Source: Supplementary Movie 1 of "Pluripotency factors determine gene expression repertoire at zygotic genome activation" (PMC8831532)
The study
The authors make zebrafish embryos lacking the transcription factors Sox19b, Pou5f3 (mutant name spg) or both, and test what these factors do in early development and zygotic gene expression.

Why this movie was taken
To compare mutant development with wild type (WT) side by side. M means the maternal contribution is missing; MZ means both maternal and zygotic are missing. Transmitted light on a stereomicroscope, no fluorescent marker. Embryos of each genotype, collected in parallel and out of the chorion, lie in an agarose chamber. Five independent recordings follow one another: (1) WT, MZsox19b, Msox19b; (2) WT, MZsox19b, MZspg, MZsox19bspg; (3) WT, MZspg, MZsox19bspg; (4) WT, Mspg, Msox19bspg; (5) WT, Msox19b, Msox19bspg. Left-to-right order varies, so follow the labels ("Msox", "Msoxspg" are short forms). Images every 3 min for about 24 h; the clock shows time after fertilization (hh:mm) and presumably restarts with each part. Scale bar 0.5 mm.

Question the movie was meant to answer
How do embryos of each genotype compare with wild type in the timing and form of their development?

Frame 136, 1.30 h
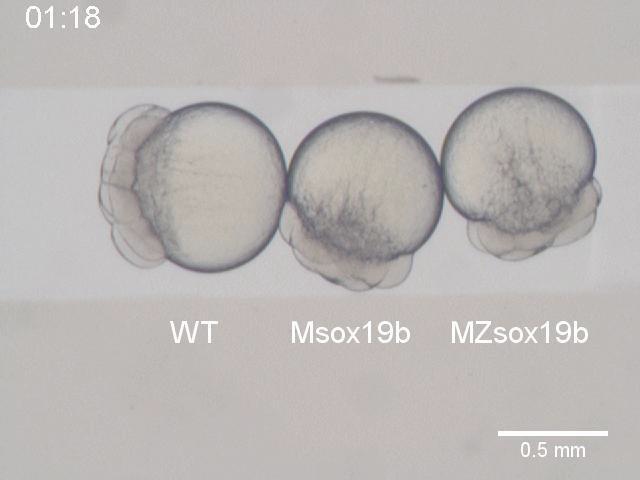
Each zebrafish embryo is a cap of cells at the animal pole sitting on one large yolk cell. Cleavage is meroblastic: fast, nearly synchronous divisions split the cap but leave the yolk whole, and at this stage the lowest blastomeres normally stay open to it through cytoplasm. From other work, maternal mRNA and protein run these early cycles, and the main wave of zygotic transcription begins near 3 h, around the midblastula transition. Sox19b and Pou5f3, both supplied maternally, help open chromatin and activate early zygotic genes. The first recording removes Sox19b only: Msox19b lacks the maternal supply but can make zygotic Sox19b, while MZsox19b lacks both.

At 01:18 all three embryos are in early cleavage, at roughly the 8- to 16-cell stage; overlapping cells prevent an exact count. Large, rounded blastomeres bulge from the animal pole with clear furrows between them, and the yolk is undivided. Granular streaks in the yolk converge on the cap, probably the channels through which cytoplasm streams into the blastodisc. The embryos lie at different angles, so the caps look different without implying a defect. The mutants have cleaved about as far as WT, so these first divisions evidently do not need maternal Sox19b; any role in gene activation has yet to be tested.

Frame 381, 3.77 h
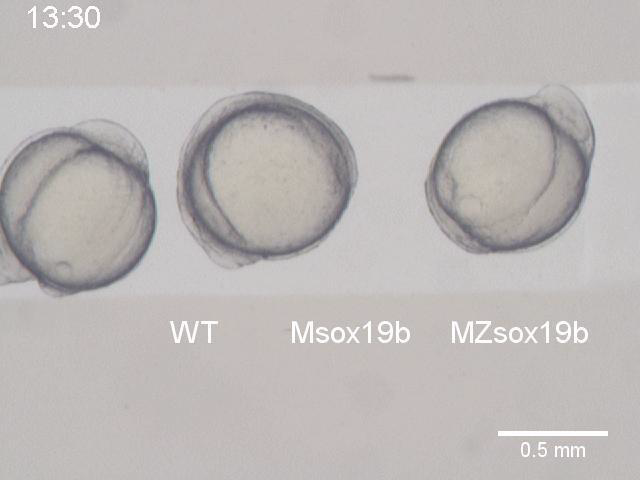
By the clock, 12 hours have passed, and all three embryos have gone from cleavage through gastrulation into segmentation. By 03:18, cleavage has made a finely cellular blastoderm in each, with no obvious lag. The first clear difference is doming, when the yolk bulges into the cap: it starts near 04:15 in WT and roughly 40 minutes later in both mutants. At 05:18 the WT margin is near the yolk equator, whereas both mutant caps still cover less, though tilt makes this approximate. At 09:06 WT has enclosed its yolk and lengthened with a raised axis end, while the mutants remain round. MZsox19b raises an axis end only at about 11:50, and Msox19b shows its axis at 12:18, when it turns into profile.

By 13:30 both mutants have an axis with raised ends, so losing Sox19b delays rather than blocks gastrulation, in line with other work finding it dispensable for normal development (PMC10502082). The lag seems to grow from under an hour at doming to about three hours at axis formation, although orientation inflates the later figure. Since Msox19b lags too, the maternal supply probably sets the early pace, perhaps by timely activation of zygotic genes; Pou5f3 and related SoxB1 factors may support the recovery.

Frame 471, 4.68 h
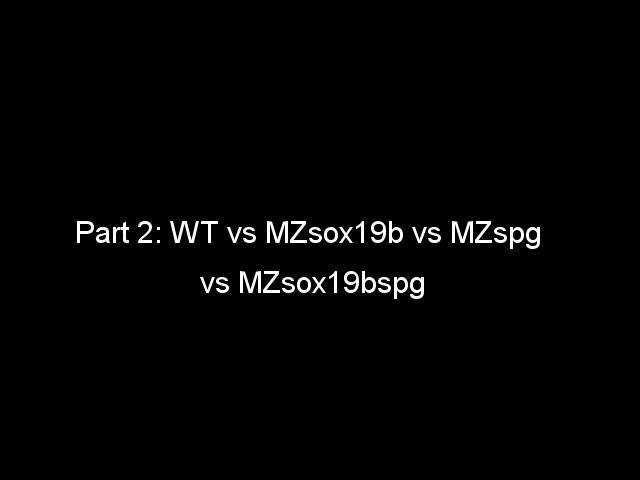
All three embryos of the first recording go on through segmentation: the head enlarges and the tail bud lifts off the yolk to extend the trunk. In MZsox19b a small tail bulge at 14:18 becomes a curled, free tail by 17:18, and the yolk narrows beneath it from a sphere to a pear shape, probably the start of the yolk extension. WT has a deeply indented yolk by 15:42, and at 17:18 a sculpted head and a pale, curved tail. Msox19b also frees its tail by 17:18, though its yolk still looks round, perhaps because of the viewing angle.

Since MZsox19b makes a tail, this step does not require Sox19b from either source, which supports a delay rather than a block. Related SoxB1 factors may substitute, but the movie cannot show that. The current frame only introduces the second recording, where removing Pou5f3 alone and with Sox19b tests whether Pou5f3 sustains this recovery.

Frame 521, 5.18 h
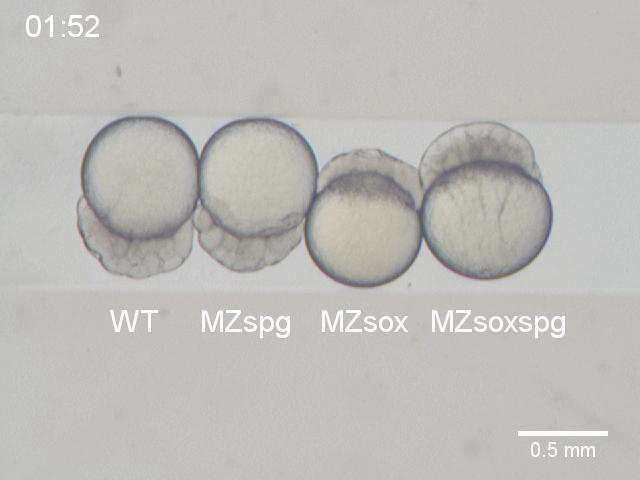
The second recording opens with all four embryos in mid-cleavage, still before the main zygotic wave. At 01:52, WT and MZspg show lobed caps of rounded blastomeres, smaller than those seen at 01:18 in the first recording, consistent with roughly the 32-cell stage, though overlap prevents a count. MZsox19b and MZsox19bspg also carry a domed cap on an undivided yolk, but their outlines are smoother and their furrows fainter. That could reflect viewing angle or cell-cycle phase, since blastomeres alternately round up and flatten against each other, so a single frame cannot establish a delay.

Streaks run through the MZsox19bspg yolk toward its cap, probably the same cytoplasmic channels seen earlier. Their absence in the other three may reflect tilt or slightly different timing. Forming a cleaving blastodisc evidently does not need Pou5f3 or Sox19b, even with both missing, as expected if other maternal products run these cycles.

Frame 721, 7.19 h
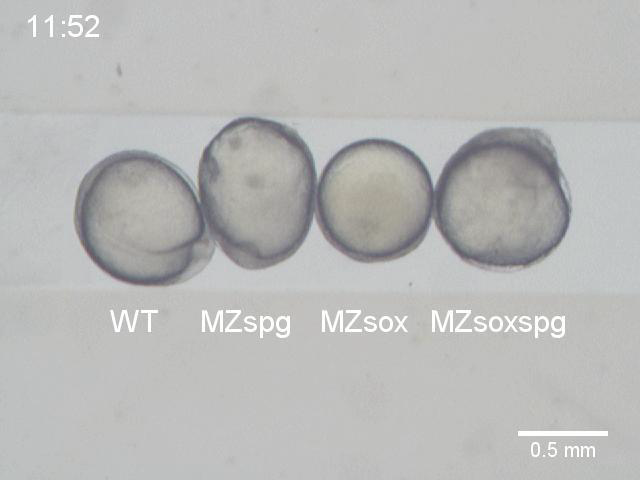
Over these ten hours all four embryos make a finely cellular blastoderm, visible by 03:28, but then dome at different times. WT's yolk bulges into its cap from about 04:45. The double mutant follows surprisingly soon, its cell-yolk boundary bowing by 05:04 to 05:16; MZsox19b domes near 05:30 and MZspg only near 06:00. Losing both factors thus delays this step less than losing Pou5f3 alone, though tilt makes the small gaps tentative.

Form then goes wrong without Pou5f3. In the double mutant a thick ridge forms at the margin by 06:52, possibly an exaggerated dorsal thickening. By 10:16 it is a heap indenting the yolk, and a small point protrudes briefly from the other end, probably yolk caught in the closing margin. MZspg's margin is still near the equator at 07:40 and turns ragged near the vegetal pole by 10:28, while dense clumps gather in its cell layer and its yolk elongates.

By 11:52 WT has a recognizable axis with a raised end. MZsox19b is enclosed and round, matching the delay in the first recording. Neither Pou5f3-deficient embryo shows a normal axis.

Pou5f3 loss probably misregulates early zygotic genes needed for adhesion, cell survival and coordinated movement; MZspg gastrulae in other work already show excess cell death (PMC3958507).

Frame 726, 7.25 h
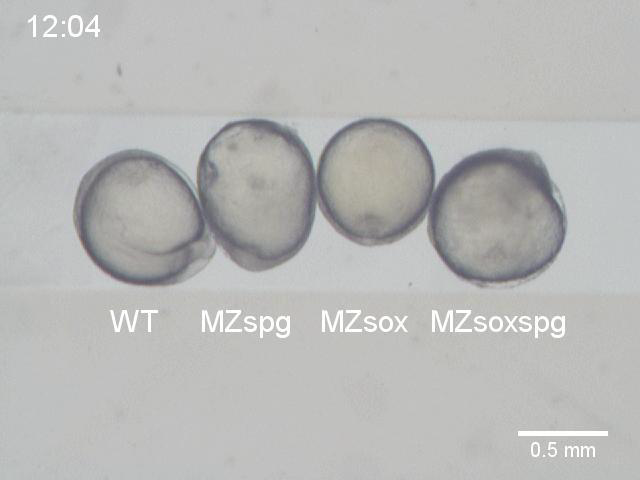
Over these 12 minutes MZsox19b and the double mutant mostly roll and shift against each other, and little new form appears. Rolling may follow as cells redistribute their weight over the yolk, though passive settling would look the same.

The turn is still useful, because it brings a small dense patch in MZsox19b, only vague at 11:52, close to the edge beside a thin rim of tissue. This is probably a local gathering of cells, perhaps the tail bud or the closing blastopore, which would fit late gastrulation in an embryo that is delayed but proceeding. The patch alone cannot tell these apart.

In MZsox19bspg the cell heap looks lower, but the whole embryo has turned, so this is not evidence of spreading. The cells still pile to one side of an indented yolk. MZspg keeps its irregular yolk without a normal axis, and WT keeps its raised axis end, so the ranking of defects is unchanged.

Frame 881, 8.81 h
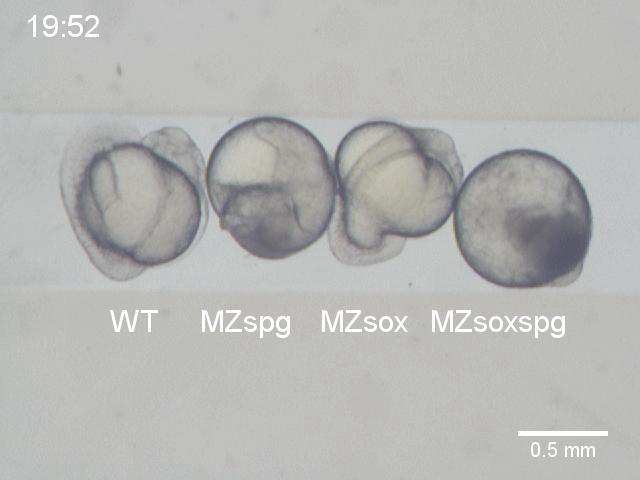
The two embryos without Pou5f3 lose their cell layer into one-sided masses, while the embryo lacking only Sox19b builds a body. In MZsox19b a raised axis end, probably the head, appears by 13:28 and enlarges. The axis crosses the yolk as paired lines, and from about 18:00 the opposite end lifts off as a tail bud, with the yolk narrowing beneath it by 18:28. WT is further along: its tail already stands clear of the yolk by 17:16. The delay therefore persists, but Pou5f3 and remaining SoxB1 factors probably carry morphogenesis forward.

In MZsox19bspg a clear space opens between the surface and the cell mass by 13:40, and the cells draw together into a dense clump by 14:40 that then changes little, with only a small pale bulge beside it. In MZspg, from 14:04, an oblique boundary separates clear yolk from cells crowded at one side; internal folds form, but no free tail. Cells that had spread thus appear to draw back rather than merely fail to advance. A similar late retraction is known in a severely dorsalized maternal mutant, ints6 (PMC3814294), so failed attachment, excess dorsal fate or both are possible. The clump's opacity could reflect thickness, dying cells or both; neither embryo has visibly burst.

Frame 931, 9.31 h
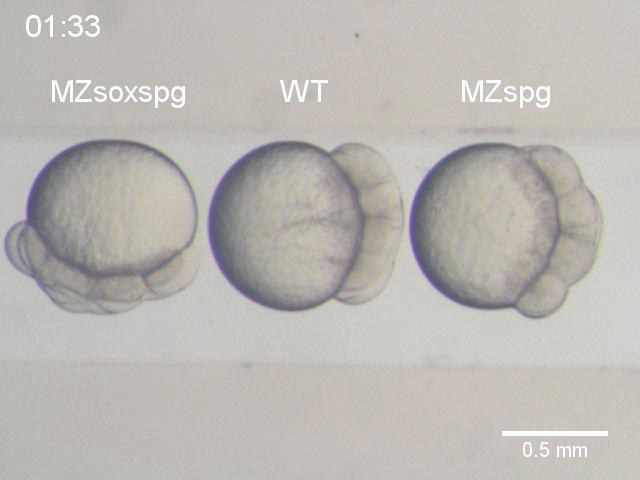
The third recording returns to early cleavage with fresh embryos, repeating the test of Pou5f3 loss alone or with Sox19b loss. At 01:33 WT, MZspg and MZsox19bspg each carry a cap of large blastomeres on an undivided yolk, about four cells across in WT and MZspg, consistent with roughly the 16-cell stage, although hidden cells prevent a count.

The mutant blastomeres bulge as separate lobes, whereas WT cells lie flatter against each other under a smooth outline. In the second recording the double mutant had the smoother cap and WT the lobed one, so this reversal supports cell-cycle phase or viewing angle over genotype. The yolk streaks have switched too: they are now clear in WT and not in the double mutant. MZspg instead has a granular band beneath its cap, probably cytoplasm collecting there.

The severe later failure thus again starts from near-normal cleavage, as expected if maternal products other than Pou5f3 and Sox19b drive these divisions.

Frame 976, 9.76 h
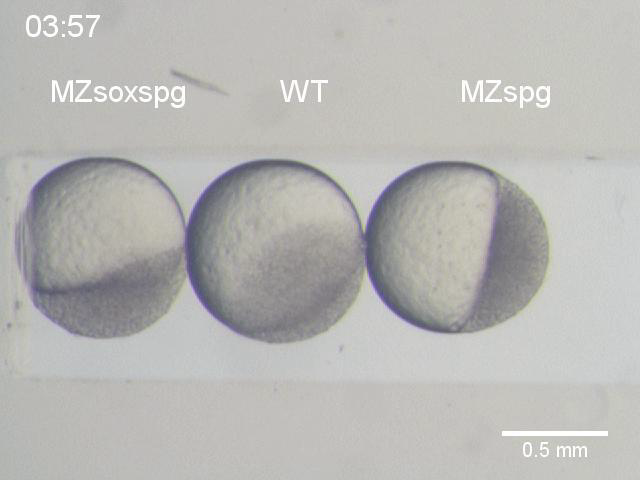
All three embryos complete cleavage and become blastulae, cutting much the same volume of cytoplasm into ever smaller cells. The large blastomeres of 01:33 give way to a coarse mosaic by 02:21 and a fine-grained blastoderm by 03:09. MZspg's cells look slightly coarser than WT's at 02:21 and 02:45, perhaps one cycle behind or differently angled, but this gap has closed by 03:09.

The caps also compact against the yolk, changing from raised mounds to part of one nearly spherical outline, probably as blastomeres adhere and surface tension evens out. The cell-yolk boundary flattens, earlier in WT (nearly straight by 03:09) than in MZspg (by 03:57); the double mutant's is still curved at 03:33. Tilt makes that small lag tentative.

In other work the main zygotic wave begins about now, so Pou5f3 loss should matter from here. The flat boundary is normal at this stage; in the second recording MZspg lingered in it about an hour longer than WT, the double mutant only briefly. WT has turned by 03:57, so its blurred edge cannot be read as doming.

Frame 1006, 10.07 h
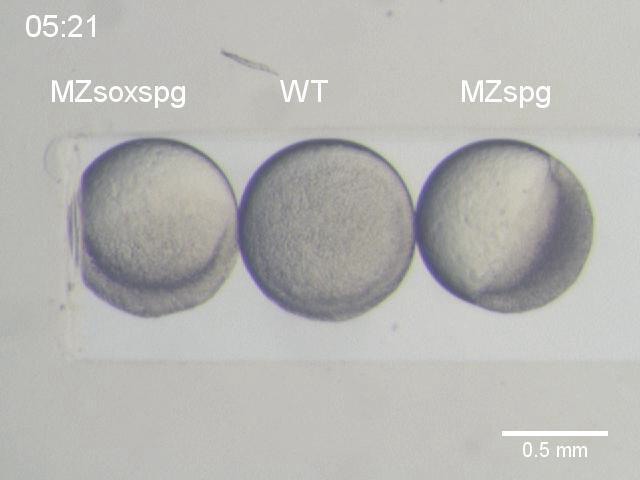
The blastulae now start doming, the first step of epiboly, in which the yolk cell bulges into the blastoderm as the cell cap thins and spreads. The double mutant's boundary bows by about 04:35 and becomes a deep cup with a thinner cap by 04:57. MZspg stays almost straight until then, bulging clearly only from 05:09. WT has rolled its animal face into view, so its cell layer fills nearly the whole face by 04:57 and the start of its doming cannot be timed; a faint arc near its edge at 05:21 probably marks the domed yolk beneath a thin layer.

In other work, doming involves deep cells intercalating radially and the surface layer expanding. Neither Pou5f3 nor Sox19b is therefore absolutely required to start it; Pou5f3 loss alone probably slows it. The double mutant's lead over MZspg repeats the order in the second recording, which makes it less likely to be a tilt artefact. Perhaps the two factors oppose each other on some early genes, so that removing both partly restores the timing, although the later form of the double mutant is no better.

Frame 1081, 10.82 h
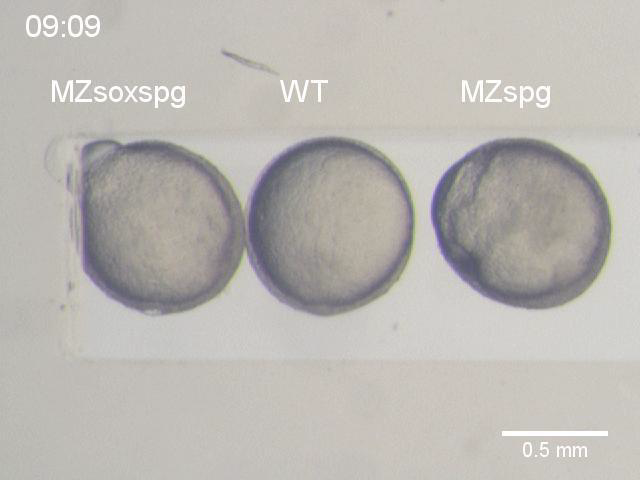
All three blastoderms now spread over the yolk, so losing Pou5f3, even with Sox19b, does not stop epiboly. WT's cap thins to a narrow, even rim around the yolk by 07:57 and stays smooth; a small arc drifting across its face near 08:57 may be its blastopore closing.

In both mutants the yolk pushes far into the cap by 06:45, leaving a thin shell with a stepped margin. MZspg's margin then crosses toward the vegetal side, where by 09:09 it is an uneven, folded furrow with dense cells around protruding yolk. The double mutant is further along: its margin narrows to a collar around a yolk bulge from about 08:09, and the bulge shrinks to a small knob by 09:09.

In other work, a circumferential actomyosin band in the yolk cell helps pull the blastoderm vegetally (PMC12912265), and in the betty boop mutant an over-constricting margin bursts the yolk at half coverage (PMC2652113). Probably this band keeps contracting here while cell spreading is uneven, squeezing the exposed yolk without bursting it. The brief pinched end in the second recording's double mutant is probably the same thing.

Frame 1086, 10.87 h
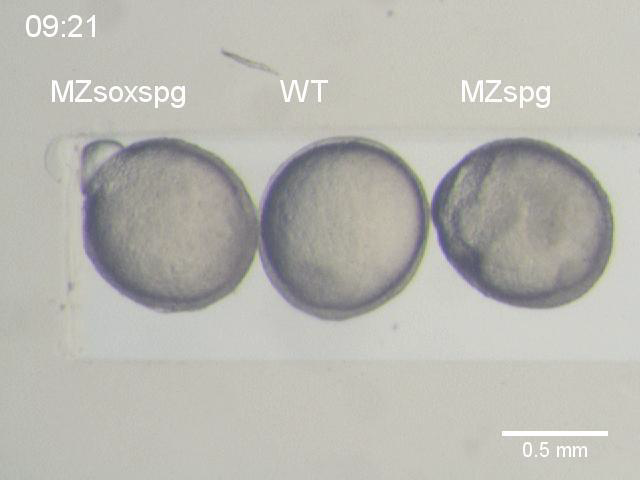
The double mutant's margin probably goes on closing around exposed yolk: the small, clear bulge now stands out from the cell-covered body, with a sharper notch at its base. Over the same 12 minutes the embryo slides away from the chamber wall and pushes its neighbour along, so part of this gain may be release from the wall or a turn. The bulge remains clear and smooth-edged, with no visible sign that the yolk has burst.

WT has been displaced and has also rolled, which brings a continuous pale rim of tissue into profile around its yolk. A faint dense patch now lies near one edge, possibly thickened axial tissue or cells near the closing blastopore, though the view cannot distinguish these. Its sudden appearance fits rotation better than growth.

MZspg barely changes. Its uneven furrow and crowded marginal cells persist while WT stays smooth, so its distorted margin is not a momentary effect of viewing angle.

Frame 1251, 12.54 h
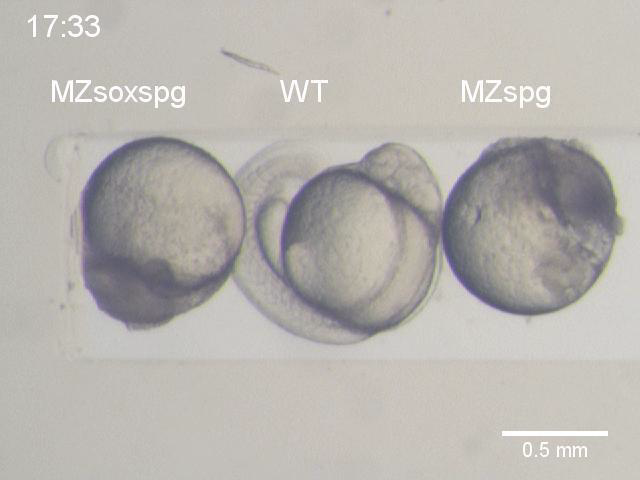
WT builds a body over these eight hours, while both Pou5f3-deficient embryos heap their cells at one end and then draw them off the rest of the yolk. WT's head rises by 10:45, and its tail bud lifts off the yolk from about 13:33, curling free by 17:33. Faint folds in the head are probably brain and eye primordia, and convergence and continued tail-bud growth probably lengthen the axis.

The double mutant's yolk knob has gone from view by 10:21, through retraction, enclosure or rotation. A thick cap with a dense knot, indenting the yolk, stands out by 10:57, and the embryo lengthens. From about 12:57 cells retreat from the far yolk, and by 14:57 they form a dense clump with a sharp boundary beside clear, rounded yolk. MZspg also thickens at one end by 10:57; from 12:09 its cell layer breaks into a ragged edge with loose cells over bare yolk. Neither extends a tail.

Epiboly thus advanced far in both, but the layer did not hold. The ints6 maternal mutant, severely dorsalized, shows a comparable retraction just before yolk closure (PMC3814294), and excess cell death is known in MZspg gastrulae (PMC3958507), so dying or shed cells may contribute to the darkening. Matching clumps in two recordings make the genotype effect more convincing.

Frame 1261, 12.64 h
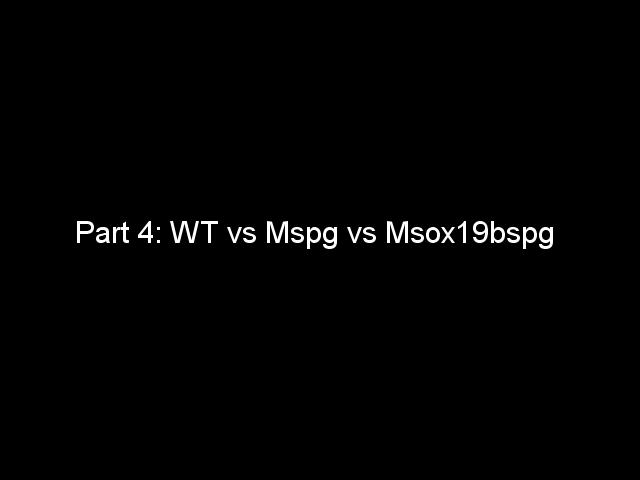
WT now turns over repeatedly between its two neighbours, probably because its trunk muscles have begun to twitch. At 17:45 it lies on its side, head and tail nearly meeting; by 17:57 it has turned again, with the tail swung to the opposite side. In other work, spontaneous coiling begins near 17 h, driven by spinal motor neurons, so the timing fits. Images minutes apart cannot catch a contraction, and passive rolling remains possible.

The side view exposes repeated blocks along the trunk, the somites, and yolk drawn out beneath the tail as the yolk extension. The double mutant barely changes and MZspg shifts only slightly, perhaps pushed by WT. Neither shows somites or a free tail, so they have not visibly caught up.

The current frame only introduces the fourth recording. Mspg and Msox19bspg lack the maternal supply but can make zygotic products, testing whether later expression rescues axis formation.

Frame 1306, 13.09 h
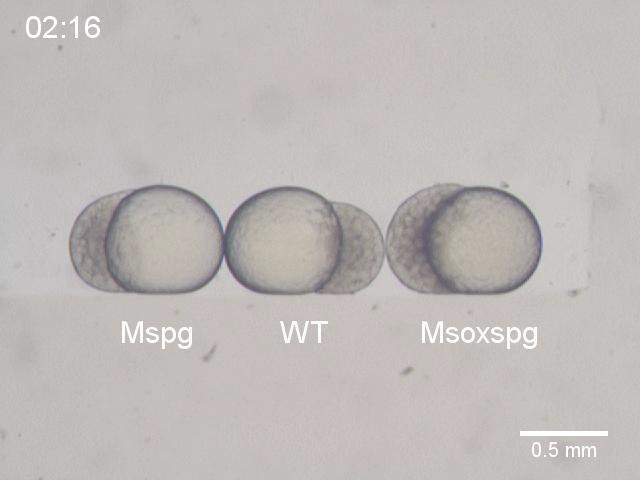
The fourth recording opens in late cleavage, before the main zygotic wave, so the paternal genes that could rescue these maternal mutants are probably still mostly silent. At 02:16 Mspg, WT and Msox19bspg each carry a tall mound of small blastomeres on an undivided yolk, roughly the 64- to 128-cell stage by clock and texture, though stacked cells prevent a count. The mounds are smooth in outline, with no obvious lag in either mutant, again consistent with other maternal products driving these divisions.

Msox19bspg has the broadest cap, with a dark zone where it meets the yolk, and WT the narrowest. Tilt or egg-to-egg variation in cytoplasm could explain this. The yolk edge bows toward the cap in all three, but this is too early for doming and probably reflects a tilted yolk overlapping the cell mound.

The informative comparison comes later: whether zygotic Pou5f3, and Sox19b in the double mutant, arrives early enough to restore epiboly and an axis.

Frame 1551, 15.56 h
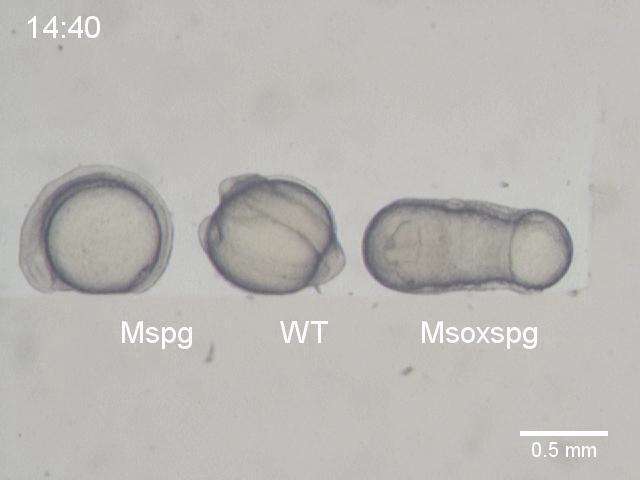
Zygotic supply now separates the two maternal mutants: Mspg builds a body, while Msox19bspg spreads over its yolk and then stretches into a tube that pushes yolk out of one end. WT's margin is well past Mspg's at 06:28, when Mspg's yolk domes into a thick cap. By 08:28 Mspg's margin nears the vegetal end, and by 10:28 it looks enclosed. At 14:40 its axis wraps the yolk with a raised head end, less advanced than WT, whose axis end is raised by about 10:30. Zygotic Pou5f3 from the paternal allele probably supports this catch-up, perhaps with maternal Sox19b.

Msox19bspg is not slow at first: its margin looks ahead of Mspg's at 07:40, though it is tilted, and a rim surrounds it by 08:28. From 10:28 it tapers toward a dense, ruffled tip, probably the margin at the blastopore. From 12:28 a clear lobe of yolk swells out beyond this tip, and by 14:40 the embryo has lengthened from about 0.74 to 1.18 mm with a sharp collar at the lobe. Folds at the opposite end are probably brain, and cross-bands appear to run round the body. Such an elongated, ringed shape fits strong dorsalization, with cells converging round the whole circumference, because other dorsalized mutants expand neural tissue circumferentially (PMC3814294). Only fate markers could confirm it.

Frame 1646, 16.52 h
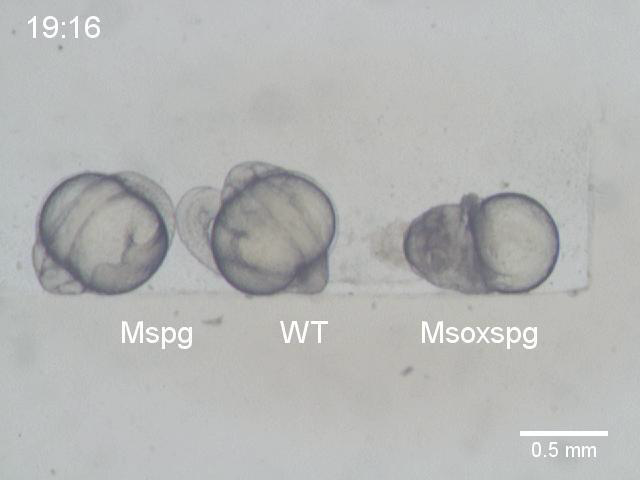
Msoxspg is strangled by its own cells and then ruptures, while Mspg and WT go on building bodies. From 14:40 its middle narrows into a waist, and by 17:16 the brain-like folds have been drawn into it, leaving two rounded yolk lobes. A small bleb appears on the head-end lobe at 17:28, a clear yolk sphere bursts out there at 17:40, and within 12 minutes it has collapsed to granular material beside a dark cell mass and one intact lobe. The waist lies in the trunk, behind the head folds, not at the collar where the margin was, so the margin's actomyosin ring is unlikely to be the only cause. Trunk cells converging round the whole circumference, as expected of strong dorsalization, would squeeze the yolk from the middle; lysis before 24 h is common in dorsalized ints6 mutants (PMC3814294). Cell death could also weaken the surface.

Mspg's trunk shows as paired lines across its yolk, running from a folded head over the far side, where it forms a pale rim. Its tail bud is probably on the near face, close to the head: from 16:40 a fold pushes into the yolk there and deepens, much as in WT of the first recording when its tail began to free itself. WT curls its own tail well free by 19:16, so Mspg remains delayed but intact. Maternal Sox19b may buffer Pou5f3 loss until zygotic Pou5f3 takes over.

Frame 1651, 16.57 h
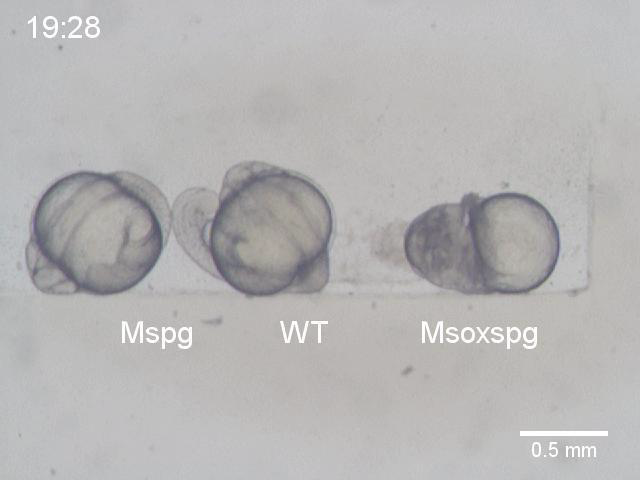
WT's growing tail now presses on its neighbour. Between 19:16 and 19:28 the gap between WT's curled tail and its yolk opens slightly, and Mspg is displaced away from the contact. A twitch of WT's trunk muscles would fit, as suggested in the third recording, but images this far apart cannot show a contraction, and release of built-up contact or passive settling is possible.

Mspg moves as a whole: its folded head, the lines across its yolk, the pale trunk rim and the fold in its yolk keep their arrangement, so the shift is neither growth nor evidence of its own movement. No free tail stands clear of its yolk, keeping it behind WT.

Msoxspg holds its ruptured form, with a mottled cell mass beside an intact yolk lobe. No further yolk escapes and no axis reorganizes, suggesting that the remaining membrane is stable for now.

